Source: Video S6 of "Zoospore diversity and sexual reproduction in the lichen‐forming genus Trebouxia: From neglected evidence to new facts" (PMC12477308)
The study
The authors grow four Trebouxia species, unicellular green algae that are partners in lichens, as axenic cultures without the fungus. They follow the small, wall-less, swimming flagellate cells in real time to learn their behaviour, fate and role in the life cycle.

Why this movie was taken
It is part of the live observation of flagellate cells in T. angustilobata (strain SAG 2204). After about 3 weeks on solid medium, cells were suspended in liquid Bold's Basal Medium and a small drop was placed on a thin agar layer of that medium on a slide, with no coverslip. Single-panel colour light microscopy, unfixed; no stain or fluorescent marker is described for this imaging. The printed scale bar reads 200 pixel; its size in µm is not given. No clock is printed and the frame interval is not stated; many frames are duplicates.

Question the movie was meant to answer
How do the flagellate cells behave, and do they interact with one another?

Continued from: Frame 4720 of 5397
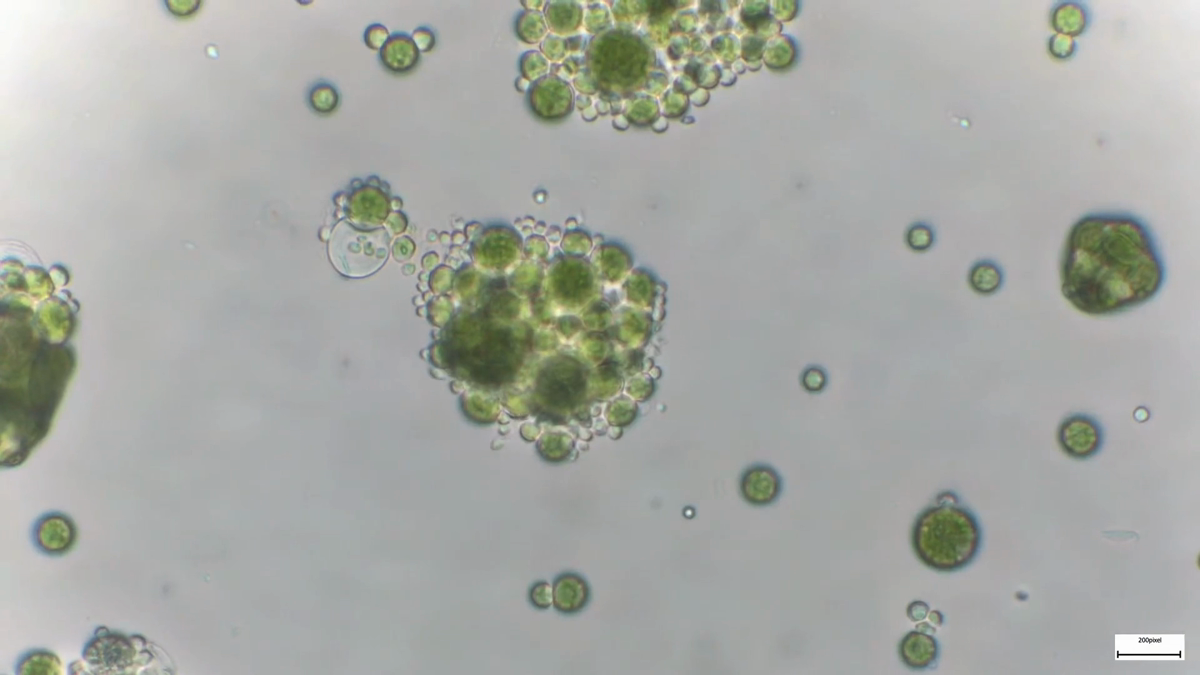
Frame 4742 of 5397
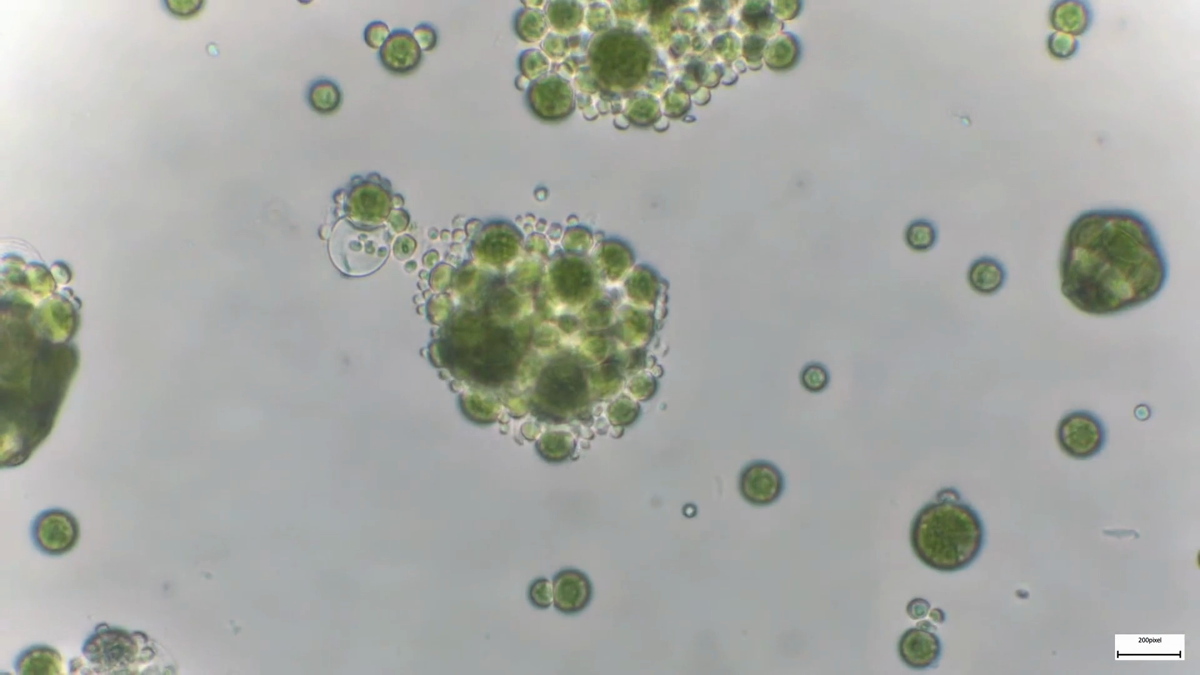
The algae keep their arrangement over this short interval, and the flagellates show only small movements at the colony surface. The lower of the two lower-left swimmers turns up among the small cells near the lowest walled cell, where it is hard to see, and the upper one is drawn in close to the margin. A faint, slender body off the right flank of the central colony also becomes visible. The focal plane shifts at the same time: the fixed thin body on the far side narrows to a sharper line and the spent sporangium's wall shows its crease again, so faint appearances are weak evidence of movement.

The rounded former spindle beneath the walled cell beside the sporangium holds its place and compact shape through the refocus. That fits a cell that has stopped travelling after rounding up, but I cannot see flagellar loss or wall building. The four daughters stay inside the empty wall, and no release or new pairing is visible.

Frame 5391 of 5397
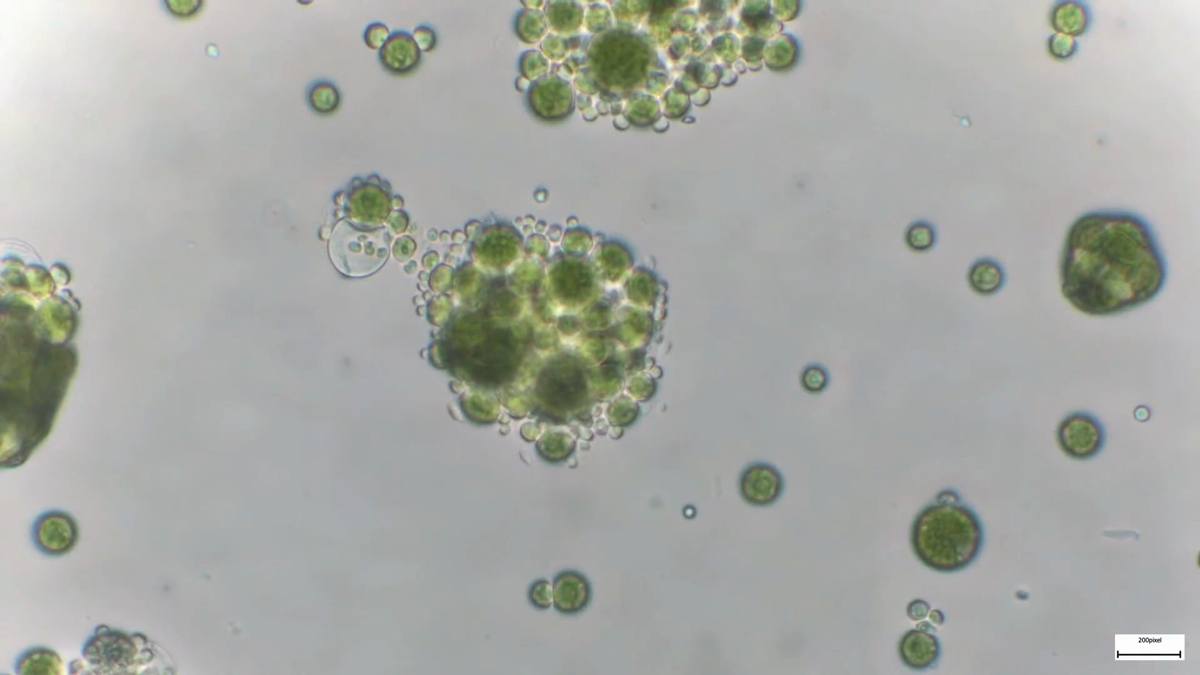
The flagellates keep working the colony surface to the end of the movie. One swimmer at the lower-left flank of the central colony is in view for most of this interval: it turns beside the small walled cell high on the margin, slips down behind the curve of the next large cell, comes back, and ends slightly out in the liquid, broad side on. Its route runs both ways within a short stretch, so it is patrolling and not migrating. A second works the margin nearer the lowest walled cell. Others pass the upper-left shoulder and line the right flank. Neighbouring walled cells stay in place and much the same focus, so this is real movement, and none of these swimmers joins another.

The rounded former spindle beneath the walled cell beside the spent sporangium keeps its site. In several views it shows two halves with a notch or pale line between them, and its outline stays a little longer than wide. It may be a fused pair whose contents have not fully blended, or a single settled cell with a two-lobed chloroplast. No wall is resolved and no division is seen, so a zygote is plausible but not proven.

The daughters inside the empty wall never leave.

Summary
The culture holds several life-cycle stages together: walled, chloroplast-filled cells, crowded colonies, spent sporangium walls and small, pale, slender swimmers. In *Trebouxia*, sporangia release walled spores or biflagellate swimmers. No release was seen here, so it probably preceded filming. Times are frame numbers because the interval is unknown.

From frame 1 to 5391 the walled cells kept their arrangement, without visible growth or division, while swimmers moved along the central colony throughout. The one lasting change is beside the spent sporangium. A dark spindle, present from frame 1 and notched as if made of two parts end to end, rocked there with its length about 2.2 to 2.6 times its width until about frame 1600. It then shortened by about a quarter to a third overall and broadened, and was nearly round by about 2400. It kept its site to the end, at times still showing two halves. Individual swimmers can be followed in steps: around the colony's upper shoulder (3475–3682), from the walled cell above the sporangium to the colony's upper-left edge (4195–4492), and up and down the lower-left flank (4159–4294 and 4500–5391). The thin bodies in open liquid never moved.

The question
Partly answered. The flagellate cells swim close to walled cells, pivot or turn in place, pause for long periods, move on and return. Flagella are not resolved, so the drive is inferred.

Whether they interact is shown less directly. Most meetings between swimmers are brief, as near 1549, and end in separation. The spindle is the best candidate for a pair: its two parts turn together from frame 1 and the body shortens into one round cell, as expected of two gametes joined at one end and merging into a zygote. In companion Video S5, captioned as posterior-end fusion in this species, a body pointed at both ends rounds up in a similar way, although I cannot confirm that it is the captioned pair. Against this, first contact was not filmed, the spindle is not clearly longer than the longest single swimmers, and a lone zoospore with a lobed chloroplast would also round up on settling. Fusion is therefore probable but not proven. Other work on *Trebouxia* reports both gamete fusion and asexual zoospores in such cultures (PMC12835649).

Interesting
1. All swimmers stay within about a body length of the central colony and its satellite cells; none crosses open liquid. Attraction to walled cells is possible, but the drop had no coverslip, and the movements in companion Videos S7 and S8 fill smooth-edged halos around the cells, as a meniscus of liquid would. Confinement by a thin film is the simpler guess, and the method is described as spatially confining the cells (PMC12835649). Deeper liquid, or inert beads in place of colonies, would separate the two.

2. About four small daughters stay inside the spent sporangium wall throughout (frames 1–5391). They may be walled spores left behind, or swimmers that failed to escape and settled inside. Their retention is clear; their origin is not. A cell-wall stain, flagellar labelling and longer filming from before release would test this.

3. The rounded body still looks two-part late on (around 4789–4897). Two chloroplasts lying side by side would mark a young zygote; two lobes of one chloroplast would mark a single settled cell. A DNA stain counting nuclei, or counting four against two flagella at frame 1 under higher magnification, would decide.

